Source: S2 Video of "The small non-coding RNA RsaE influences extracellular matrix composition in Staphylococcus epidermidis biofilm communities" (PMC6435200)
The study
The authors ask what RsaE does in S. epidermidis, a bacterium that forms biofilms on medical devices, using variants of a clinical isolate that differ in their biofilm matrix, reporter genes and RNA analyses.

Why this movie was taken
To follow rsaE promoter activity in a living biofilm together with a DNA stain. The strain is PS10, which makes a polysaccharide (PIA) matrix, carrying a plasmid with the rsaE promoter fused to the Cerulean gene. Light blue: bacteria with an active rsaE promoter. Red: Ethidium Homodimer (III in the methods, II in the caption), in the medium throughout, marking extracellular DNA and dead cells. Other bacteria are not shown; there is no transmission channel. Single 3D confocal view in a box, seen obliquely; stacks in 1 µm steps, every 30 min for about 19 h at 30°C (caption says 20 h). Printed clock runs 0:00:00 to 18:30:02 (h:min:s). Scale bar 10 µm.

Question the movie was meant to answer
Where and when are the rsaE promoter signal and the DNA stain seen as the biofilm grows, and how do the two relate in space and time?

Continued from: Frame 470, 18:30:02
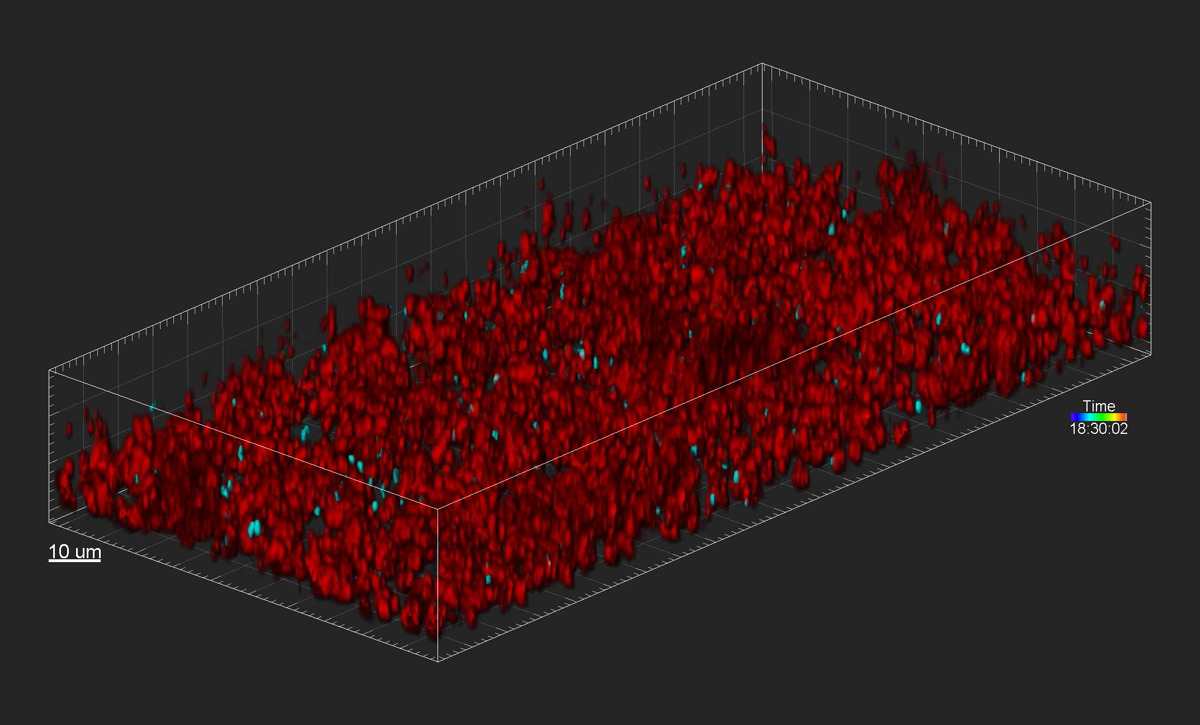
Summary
*Staphylococcus epidermidis* PS10 attaches to a surface and holds its cells together with PIA. In *S. epidermidis* generally, AtlE-dependent release adds DNA to this matrix (PMC11579364). Here Cerulean reports recent rsaE promoter activity, and ethidium homodimer marks exposed DNA and dead cells. The paper's companion movie shows the same field with all bacteria. At 0:00 a few cells are promoter-active, and one main DNA-stained cluster lies in a bacterial aggregate that detaches by 1:30. By 2:30 more than fifty positive cells or groups are present, rising in step with all bacteria from 1:00. Bacteria cover most of the base by about 3:00. From 2:30 to 5:00 stained bodies rise from dozens to hundreds, while positive cells less than double. From about 5:30 both kinds of cell mostly stay in place. Between 5:00 and 12:00 stained bodies fill the gaps and become almost one layer, which fits lysis or dye entry among anchored cells. After 14:00 the layer changes little, perhaps because lysis slows or the signal saturates. Visible positive cells fall after about 9:00, but the companion view shows that many persist under the stain.

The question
Largely answered for where and when, not for cause. rsaE promoter activity is present in a few cells at 0:00, widespread but sparse by 2:30–5:00, and still in scattered cells and small groups at 18:30. Exposed DNA begins as one main cluster and isolated spots, multiplies strongly from 2:30 to 12:00, and nearly plateaus after 14:00 (compare 5:00, 9:30, 14:00 and 18:30). The promoter signal therefore spreads before most of the DNA accumulates. Positive cells lie among, beside and then beneath stained bodies, with few possible overlaps. Their apparent decline is largely concealment: across both views, positive cells and groups increase from about 125 at 7:30 to about 170 at 14:00. After that the companion view is too dense to give a total. No cell can be followed securely from promoter activity to staining, and the movie cannot show whether RsaE causes DNA release.

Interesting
1. Promoter-active cells can keep Cerulean for hours inside the DNA-rich layer. A group in a lightly stained gap stays positive from 9:30 to 14:00, and a Cerulean-rich group near the front is covered by stain by about 11:30 yet is still positive in the companion view at 18:30. They could be a surviving, slow-growing subpopulation, or simply retain stable Cerulean. Persistence is fairly certain, survival less so. An unstable reporter, a live-cell label and single-cell tracking would test this.

2. Positive cells mostly change place until about 5:00, when only some three in ten recur at the same spot after half an hour. From 5:30 about two thirds do, and later about four fifths. Stained bodies become fixed at about the same time, well before their layer closes. A closed DNA layer is thus not needed for anchorage; PIA or crowding of the already covered base could suffice, with DNA helping. The timing is fairly certain, the cause speculative. DNase, dispersin B (which degrades PIA) and faster imaging could separate these.

3. The stained layer fills sideways far more than it thickens, and nearly stops changing after 14:00, although bacteria had already covered most of the base by 3:00. Staining therefore lags surface coverage by hours, perhaps because lysis follows crowding or nutrient limitation; DNA coating living cells, dye penetration or saturation could also shape the curve. The pattern is clear, the cause uncertain. Intensity calibration, a live-cell label and an *atlE* mutant would help.

